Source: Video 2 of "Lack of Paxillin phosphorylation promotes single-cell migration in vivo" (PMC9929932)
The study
The authors transplant zebrafish melanoma cells (ZMEL) into the hindbrain ventricle of 2-day-old zebrafish larvae. The cells spread to other tissues, including the skin, where the authors film single cells live to study focal adhesions, the structures that link a cell to the extracellular matrix, and compare them with cells in culture.

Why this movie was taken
It is part of setting up the system, looking at transplanted cells together with the matrix around them. ZMEL cells carry mCherry (magenta). The living, anaesthetised host larva carries Tg(krt19:col1a2-GFP), which labels collagen (green). Left panel: both colours; right panel: the same field, green only. Each frame is a maximum projection of a confocal z-stack, taken every 2 min for 3 h; playback 20 fps. No clock is printed. Some frames may be repeated (109 frames, about 91 distinct). A white arrow added by the authors is present in the last frame. Scale bar 10 µm. The exact age of the larva is not stated.

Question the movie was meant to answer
How do the melanoma cells and the nearby collagen fibres behave over time, and is there any sign of mechanical interaction between them?

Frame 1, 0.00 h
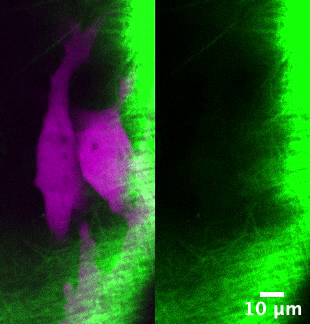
The melanoma cells have settled in the larval skin, where they lie beside a collagen matrix they could grip, remodel or simply move past. In zebrafish larvae, basal keratinocytes make much of the early dermal collagen, and the krt19 promoter uses these cells to put GFP-tagged Col1a2 into the fibres (PMC6080847). In other migrating cells, integrins bind such a matrix and couple it through focal adhesions to contractile actomyosin. Neither adhesions nor actin is labelled here, so traction would have to be inferred from fibres that bend or shift together with a cell.

At the start, one melanoma cell is stretched to about 90 µm, with a long process that forks at its tip, a polarised shape that suggests attachment at the ends. Its neighbour is broader and lies against the dense collagen, while further mCherry-positive processes, probably of a third cell, overlap the collagen below. Both cell bodies contain small mCherry-poor spots, which could be nucleoli, vesicles or pigment organelles; the clearest two in the neighbour lie about 12 µm apart. The collagen grades from a dense, streaked sheet to sparse single fibres, including a straight one crossing near the forked tip; these fibres are the most readable strain markers. Because this is a projection, overlap does not prove contact, and one frame cannot show force.

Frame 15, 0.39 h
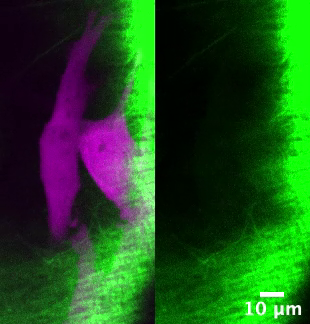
The elongated melanoma cell is reshaping its leading process while its opposite end stays nearly fixed. Over about 23 min, the broad forked tip loses its outer lobe and narrows to fine prongs angled toward the dense collagen, while the neck behind it widens as mCherry-filled cytoplasm enters. Probably actin-driven protrusion favours one branch, with cortical contraction pushing cytoplasm forward; the body has not yet followed.

The neighbour's free margin changes from nearly straight to concave, drawn out into a thin process along the dense collagen, and its opposite margin pulls away from the elongated cell. Arcs like this are typical of a contractile cell held at its ends, so it is probably under tension, though cell rearrangement could also shape it. Below, a side process disappears and a small knob forms.

The branched fibres below keep their layout. The straight fibre near the forked tip stays straight and shifts sideways by less than 1 µm, as little as the surrounding collagen, so the reshaping tip gives no sign of pulling on it.

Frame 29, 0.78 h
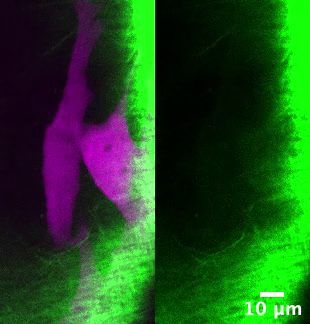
The elongated melanoma cell has redirected its leading process and is stretching mainly at that end. It holds the branch toward the dense collagen until about 0.58 h; the tip then splays, that branch shrinks to a stub, and a new prong advances to the field edge while the neck thins. A forked side branch also pushes out of the neck toward the neighbour near 0.50–0.56 h and is soon withdrawn. Probably protrusions compete for actin assembly and only some become stabilised. The opposite end creeps forward only 1–2 µm, so the cell is lengthening more than translocating.

The neighbour's thin process along the dense collagen shortens into a broader point while its opposite foot tapers, consistent with partial retraction and continued tension.

Below, the elongated cell's end reaches a curved fibre that now looks sharper. The short mCherry-positive arm lying there extends from the process of the cell below toward the foot, so two cells may touch the same stretch of matrix. They may be loading or following this fibre, but a focus change could also sharpen it. The straight fibre near the leading process stays unbent, so it gives no evidence of strong pulling there.

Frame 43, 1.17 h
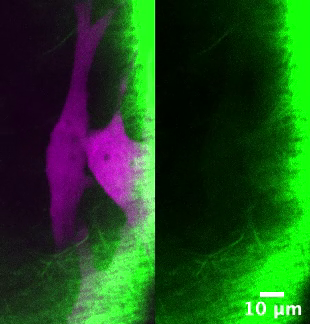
The elongated melanoma cell now keeps two leading branches at once. The collagen-side stub regrows from about 0.83 h into a roughly 10 µm prong while the other branch persists, so neither direction has yet won. A small spike on the neck, by contrast, appears near 0.92 h and is soon lost. The opposite end stays near the curved fibre, so reshaping still exceeds translocation.

The neighbour extends its thin process along the dense collagen until about 0.97 h, then draws it down to a faint, beaded strand beyond a blunter body. This resembles contraction leaving a still-attached retraction fibre, though attachment is not visible. Two mCherry-poor spots inside the cell stay 11–12 µm apart while the line joining them swings through about 40° by 1.08 h and then partly back. Spots that turn as a rigid pair are best read as nucleoli in one nucleus, which is probably being rotated by cytoskeletal forces as the cell pulls its process in.

Below, the curved fibre looks straighter and another fibre becomes clearer. Pulling could straighten it, but altered focus could too; the straight fibre near the leading process remains unbent.

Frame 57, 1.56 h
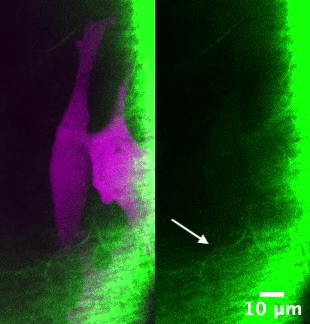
The two melanoma cells have traded phases: the elongated cell is now withdrawing its leading process while its neighbour re-extends. Both branches persist until about 1.42 h. The outer one then pulls back at least 6 µm, leaving a side stub, and the collagen-side one thins to a wisp. The cell therefore shortens from the front while its opposite end stays beside the curved fibre, as expected if the front's adhesions are weaker, though none are visible.

The neighbour's faint strand along the dense collagen refills from about 1.42 h into a continuous 12 µm process, supporting the idea that the strand was still attached. Its nucleus, followed by the paired spots, turns again by about 25–30°, while its formerly straight lower margin buckles into a blunt lobe by 1.56 h, probably local protrusion or a bleb after tension eased there.

The curved fibre, which the authors' arrow now marks, dims to about half at its collagen-side end but moves by only about 0.5 µm, no more than the dense collagen. Dimming without displacement favours a focus change over pulling, so this interval adds no evidence that the cell moves the fibre.

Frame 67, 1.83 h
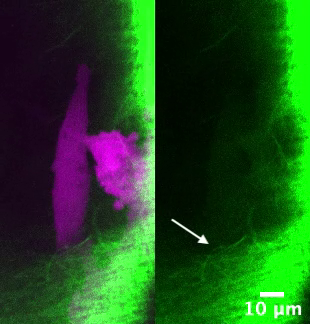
Both melanoma cells are now retracting, but by different modes. The elongated cell withdraws its leading process fairly steadily, losing about 20 µm in 16 min and ending as a blunt tip, while its opposite end stays beside the arrowed fibre. Front adhesions have probably released as cortical contraction draws cytoplasm back.

Its neighbour is probably entering mitosis. Its paired spots fade between about 1.67 and 1.75 h, as nucleoli would; in cultured chicken cells, nucleolar remodelling dominates early prophase (PMC8823707). Over the same minutes the cell loses its process along the dense collagen and compacts, and by 1.81 h irregular mCherry-poor patches appear in its centre, consistent with condensing chromosomes that exclude the reporter. Cells entering mitosis dismantle focal adhesions and raise cortical tension (PMC7423972), which would explain the abrupt release and the knobs that spread around the cell after its lower lobe had repeatedly formed and flattened. Death is less likely, as the cell stays whole, but cannot be excluded. A narrow point still reaches the elongated cell.

The arrowed fibre stays near the anchored end without following the retreating front. A straight fibre becomes visible over the neighbour, perhaps uncovered or brought into focus. The fibre near the withdrawn tip is slightly bent, by under 1 µm, but relaxation cannot be separated from a focus change.

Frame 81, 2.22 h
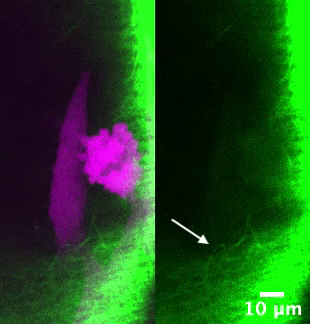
The neighbouring melanoma cell has probably gathered its chromosomes into a metaphase plate while it rounds. The irregular mCherry-poor patches draw together from about 1.92 h into one narrow band, about 15 µm long and 4–5 µm wide, which swings sharply at 1.97 h and then stays near the middle of the cell while its angle changes by tens of degrees from frame to frame. A band that turns but keeps its form fits condensed chromosomes on a mobile spindle better than a fold, though DNA is not labelled.

Knobs a few micrometres wide form, vanish and reappear around the margin, as expected when cortical contraction raises pressure and membrane lifts from the actin cortex. Such blebbing is rare in early mitosis in most cultured cells (PMC7423972), so contractility may be unusually high here. The lower extension recoils unevenly by about 5 µm, and the point toward the elongated cell has broken up into short knobs by 2.22 h.

The elongated cell's retraction slows to about 3 µm in 23 min. Its front sharpens while its opposite end stays beside the arrowed fibre, suggesting that end is better anchored. That fibre looks wavier after about 2.17 h, compatible with lost tension, but focus could also explain it. The straight fibre over the neighbour fades by about 1.97 h, which favours a focus change over uncovering by retraction.

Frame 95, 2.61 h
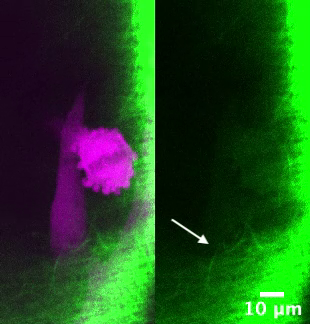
The elongated melanoma cell has resumed shortening from its front and is shifting its bulk toward the end near the arrowed fibre. Its tip withdraws about 10 µm, much of it after 2.36 h, while the opposite end broadens from a taper into a blunt foot and creeps 1–2 µm toward the collagen. This looks like the start of polarity reversal, with cortical contraction probably driving cytoplasm toward the better-held end.

The neighbour keeps blebbing while becoming rounder, its large knobs giving way to smaller, more even ones, and edges about 3 µm over the elongated cell. Its mCherry-poor band stays central and intact but rocks through several tens of degrees, as a metaphase plate on a loosely held spindle would; it does not split, so anaphase has not begun. A faint process on the elongated cell's far side brightens and lengthens until about 2.4 h, then shortens to a stub. It lines up with the neighbour's knobs, so it may be that cell's remaining process passing underneath, but it could belong to either cell.

The fibre descending from the foot becomes clearer and straighter and swings about 2 µm sideways beneath the broadening foot, while the dense collagen moves less than 0.5 µm sideways. Uniform drift cannot explain that difference, so local pulling or pushing by the foot is plausible, although the fibre near the former front fades, so focus also changed.

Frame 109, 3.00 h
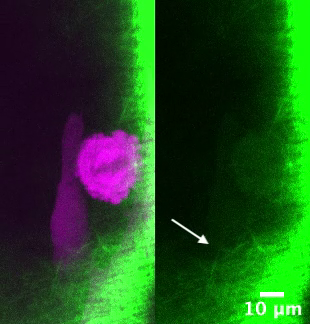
The neighbouring melanoma cell is probably held in metaphase. Its mCherry-poor band, about 15–18 µm long in a cell about 25 µm across, keeps its central place through the whole interval but rocks through about 40°, as a plate on a turning spindle would; a fold or loose organelles should not stay intact while turning. The cell becomes a near-sphere with low surface bumps. No chromosome separation or furrow appears, and without a DNA marker this stays an inference. In HeLa cells with weakened cortical control, blebbing, spindle rocking and delay before anaphase occur together (PMC4619738), so a poorly settled cortex may be holding this cell back.

The elongated cell withdraws its front another 7–8 µm and forms a waist, with its bulk near the collagen. The bright part of its foot advances only about 2–3 µm, with a fainter margin spreading farther over the collagen, so polarity reversal is incomplete. The faint far-side process is gone by 2.67 h.

The fibres beside the foot move about 1 µm in the direction of its advance and the descending one also shifts about 1 µm sideways and dims. The dense collagen moves up to 0.8 µm along that same line of advance, so drift explains much of the forward shift, but not the sideways part, where local pulling remains plausible. The rounded cell itself moves 2–3 µm, more than its matrix.

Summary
Melanoma cells in the larval skin change shape as protrusion, attachment and cortical contraction compete beside Col1a2-GFP collagen. The elongated cell starts about 90 µm long and stretches to 100 µm or more by 0.78 h, when its leading process reaches the field edge. It then keeps two competing branches until about 1.42 h. From there it shortens mainly from that front, fast until 1.83 h and in slower steps later, ending near 60 µm at 3.00 h with its bulk shifted toward the foot beside the arrowed fibre. That foot is probably better anchored, and a polarity reversal may have begun.

Its neighbour extends, thins and refills a process along the dense collagen while its nucleus turns. From about 1.67 h it most likely enters mitosis: two nucleolus-like spots fade, the process is lost within minutes, mCherry-poor patches appear by 1.81 h, and by 1.94–2.0 h they have formed a central band that persists to the end while the cell blebs and rounds. The dense collagen keeps its overall layout, while fine fibres near the foot change shape and position.

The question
Partly. The cells remodel themselves far more than the matrix. Until about 2.1 h the fibre descending from the elongated cell's foot hardly moves. It then straightens and swings 3–4 µm sideways beneath the foot as the foot broadens and advances, while the dense collagen moves less than 1 µm sideways and drifts only about 1–1.5 µm in the direction of the advance. Uniform drift cannot produce that difference, so this is the best sign of local mechanical interaction. The straight fibre near the former front bends by less than 1 µm, most clearly after that front had already left it, so it gives no clear sign of pulling. The curved fibre's earlier sharpening and dimming could be focus. With neither force nor adhesions measured and depth lost in projection, pulling is suggested rather than shown.

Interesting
1. The neighbour probably enters mitosis in the skin and stays in metaphase for about an hour without dividing, its 15–18 µm band rocking by tens of degrees. I am fairly confident of mitosis, less so of a true delay. Strong blebbing is unusual in early mitosis (PMC7423972), and in HeLa cells cortical defects combine blebbing, spindle rocking and delay (PMC4619738); confinement, aneuploidy or light stress could contribute. H2B imaging, longer recording and lower light would test this.

2. The elongated cell retracts its front but keeps its foot beside fine fibres that move locally, suggesting that local matrix or adhesion strength sets which end wins. Confidence is moderate. A paxillin reporter, laser cutting of the arrowed fibre and integrin or myosin inhibition could test this, with fibre displacement measured against distant fibres in 3D.

3. The elongated cell starts retracting at about 1.5 h, roughly 10–15 min before its neighbour rounds. The neighbour's release is explained by mitosis, so the timing may be coincidence, but contact or phototoxicity could still link them. Many pairs and isolated cells, compared at different light doses, would show whether retraction correlates with a neighbour's mitosis.

